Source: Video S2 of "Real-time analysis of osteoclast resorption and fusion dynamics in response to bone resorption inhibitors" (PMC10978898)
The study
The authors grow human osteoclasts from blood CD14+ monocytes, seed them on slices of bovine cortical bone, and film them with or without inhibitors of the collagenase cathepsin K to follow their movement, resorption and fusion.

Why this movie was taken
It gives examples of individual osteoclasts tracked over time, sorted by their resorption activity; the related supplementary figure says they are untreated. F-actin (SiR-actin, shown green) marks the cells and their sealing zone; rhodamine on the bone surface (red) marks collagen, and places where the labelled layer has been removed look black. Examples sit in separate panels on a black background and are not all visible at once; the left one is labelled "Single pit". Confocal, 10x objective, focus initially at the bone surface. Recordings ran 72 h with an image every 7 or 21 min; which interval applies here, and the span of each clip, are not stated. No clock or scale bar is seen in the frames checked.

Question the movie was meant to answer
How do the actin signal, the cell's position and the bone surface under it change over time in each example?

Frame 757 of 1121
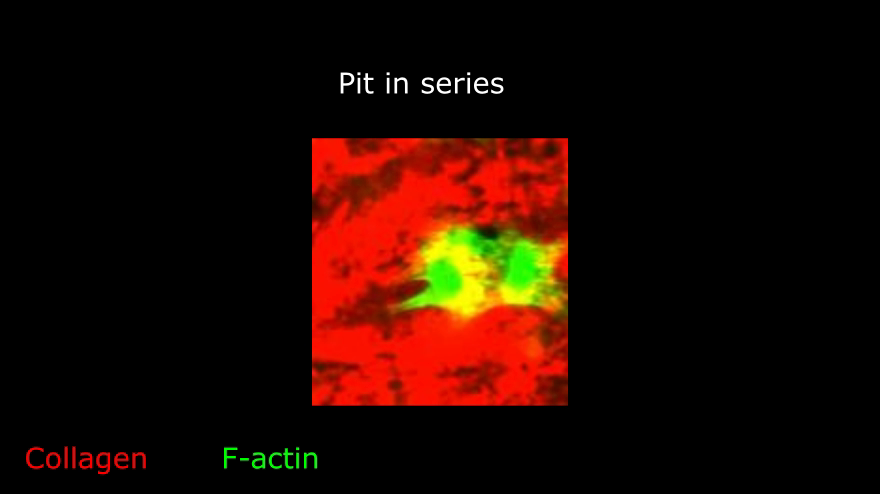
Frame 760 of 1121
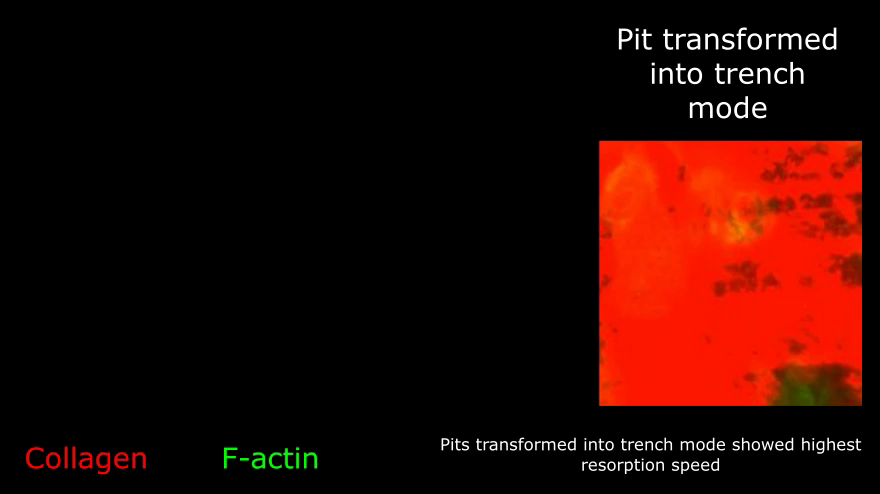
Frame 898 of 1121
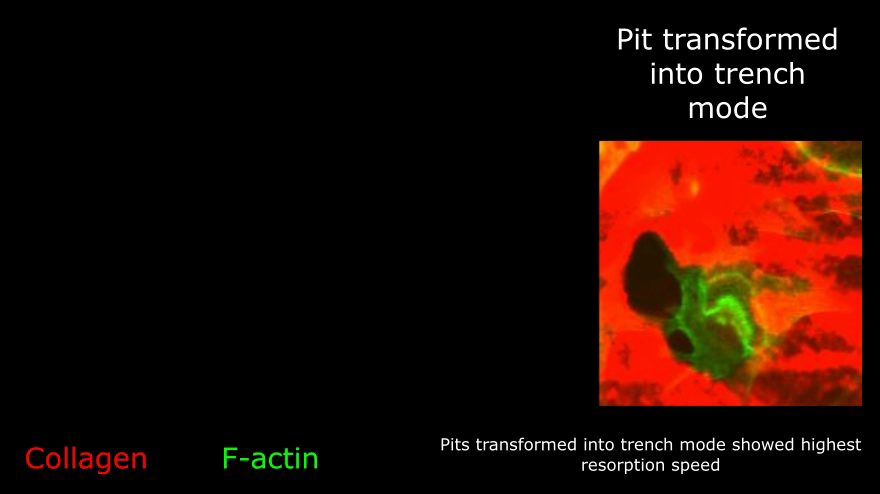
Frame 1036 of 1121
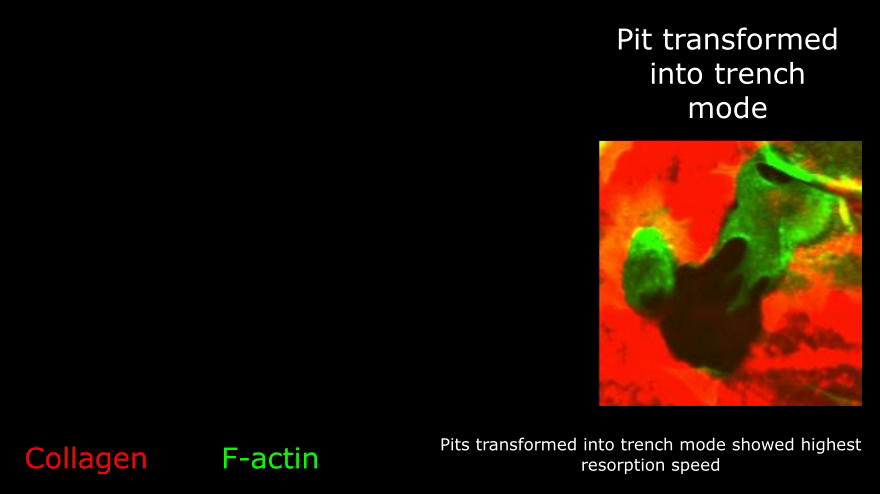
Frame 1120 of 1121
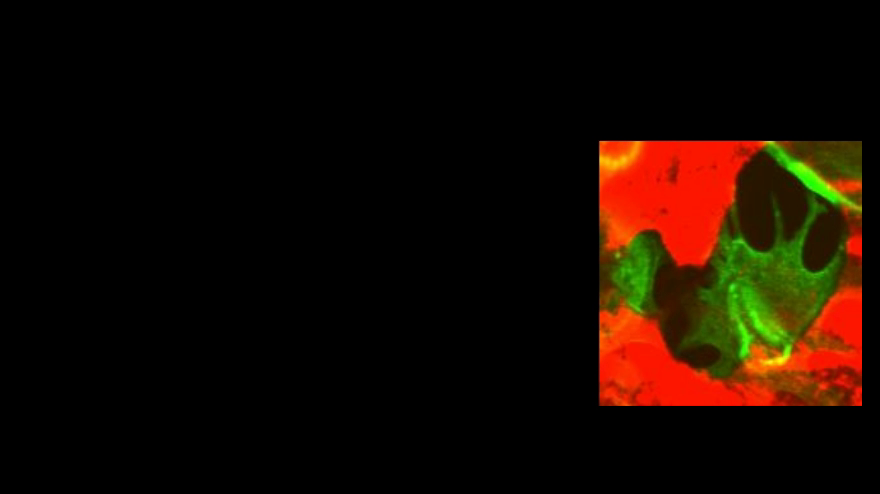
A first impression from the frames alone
Trenching osteoclast reverses course after meeting a neighbour and keeps resorbing. The frames show the actin crescent reaching the corner osteoclast (about 996-1027), re-forming on one flank, then sweeping back toward the streaks until only a narrow strip lies between two actin bands at 1120. Collagen loss continues through the turn. The cell body stays spread over the old trench, so the resorbing front appears to rotate within the cell; the cell does not stop, release and restart. Trenching is usually described as persistent forward movement. I infer that contact, or the nearby edge of leftover bone, can redirect a sealing zone without opening it. One case cannot tell contact repulsion from attraction to the leftover bone and cavity wall.

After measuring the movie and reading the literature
Bone-digging cell turns back at a neighbour
In one film, a bone-digging osteoclast that runs up against a neighbouring cell swings its digging front round and eats back through leftover bone without a measurable pause, but three large turns in the same paper's untreated films happened with no large osteoclast seen in the way, so the neighbour is not shown to be the cause.

Missing first: with one encounter, no matched cells and no depth images, neither the cause of this turn nor a continuously closed seal can be tested here.

The reversal itself is real, in 1 of 1 trenching cell in the clip. An untreated osteoclast digs upward until its actin crescent, the front of its resorption seal, meets the thick actin edge of a large corner cell. At 1009-1019 the limb against the neighbour thins away while the opposite limb stays bright, rounds up and reopens facing right and down, later down-left toward a shrinking strip of labelled bone. The bright actin turns from about +65 to -134 degrees at all four thresholds, and the map of lasting label loss shows the same turn.

Bone label keeps disappearing. Loss is 103, 100 or 86 pixels per frame during the turn, depending on threshold, against 64, 85 or 92 in the straight run before it. It falls to 61-66 afterwards. Bright actin shrinks by 24-30% but never vanishes. This argues against stop, release and restart, although a brief or deep opening could be missed.

The causal claim fares worse. Three large turns happened with no large osteoclast seen ahead. This same cell had turned by about 90-125 degrees at 876-911, with the corner cell 123-160 pixels away. The control trenches in Video 2 and Video 1 (by eye) also curve right round, more gradually. In Video 5 the flip comes with a marked fusion. Contact is therefore not needed for a large turn; whether it sharpened this one is open.

I favour available bone as the guide, with the neighbour's ground closed off. That corner was dark before contact, and only 3 of 1617 dark pixels regained label. But the neighbour never moved off, so shading is not excluded. Against my reading, the strip just ahead was still labelled at 991-1009, so the front had not simply run out of bone. Contact repulsion remains possible.

The source paper already shows turning: curved control trenches in Figs 1 and 4, and an 'OC turning' panel in Fig. 5. It uses this clip for resorption speed. Fig. S3, which shows the clip, could not be opened. Figs 6 and 7 and the video legends concern fusion and mode. Earlier work describes continuous movement of the seal and steering by collagen removal. What remains new is one sharp reversal, timed with meeting a neighbour. Comparing turn angles with and without a neighbour, over intact and eroded ground, would decide.

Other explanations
1. Contact-specific redirection by the neighbour, about 18%. For: 1 of 1 such encounter, touching limb lost first, red strip still ahead at 991-1009. Against: 3 large turns without a large osteoclast seen ahead.
2. Coincidental turn in a meandering cell, about 14%. For: this cell had turned before. Against: timing.
3. Fusion with the neighbour, about 3%. For: Video 5 control flips at a marked fusion (Fig. 6A). Against: a separate actin band and dark gap persist to 1119.
4. Seal dismantled and rebuilt: disfavoured. Raft shrinks 24-30% but never vanishes and erosion does not pause; a short or deep opening cannot be excluded.
5. Inhibitor-like 'stagnating' state: disfavoured; clip is untreated and label loss continues.
6. Splice, drift or display artefact: rejected for the turn.

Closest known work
Nearest: PMC10978898 (source, opened): control trenches that turn (Figs 1, 4) and cathepsin K at a turn (Fig. 5). What is left as new: one sharp reversal timed with meeting a neighbour, with label loss measured through it.
PMC5482982 (opened, passages): continuous trench resorption, ring not dismantled from pit to trench, 'caterpillar' seal; no neighbour-linked reversal in passages read.
PMC8042231 (opened, passages): sealing zone as a 'navigation wheel operated by collagen degradation'; explains steering, no contact case in passages read.
PMC3827903 (opened, passages): fixed-cell trail model with the ring on the remaining wall and surface; no live turn.
PMC7460581 (opened, passages): trench needs cathepsin K; nothing on turning in passages read.
PMC9255968, PMC5979552: seen in search only.

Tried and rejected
Splice scan: none inside the clip. 'Contact needed for a large turn': came out against, 3 turns without a large osteoclast seen ahead. 'Front already on bare bone': not supported for the strip just ahead, still red at 991-1009. Shading test in the corner: 3 of 1617 pixels regained red, but the cell never uncovered them, so undecided; 207 pixels elsewhere did go dark and return, so the test can detect recovery. Speeding up at the turn: not claimed, it depends on threshold. Erosion map of Video 1 failed on the caption, so that turn is judged by eye. First-turn raft path lags the crescent, so the turn angle comes from the erosion map. Hours not given because the interval is unstated. Six searches found no neighbour-triggered reversal; a limit of the search, not proof.

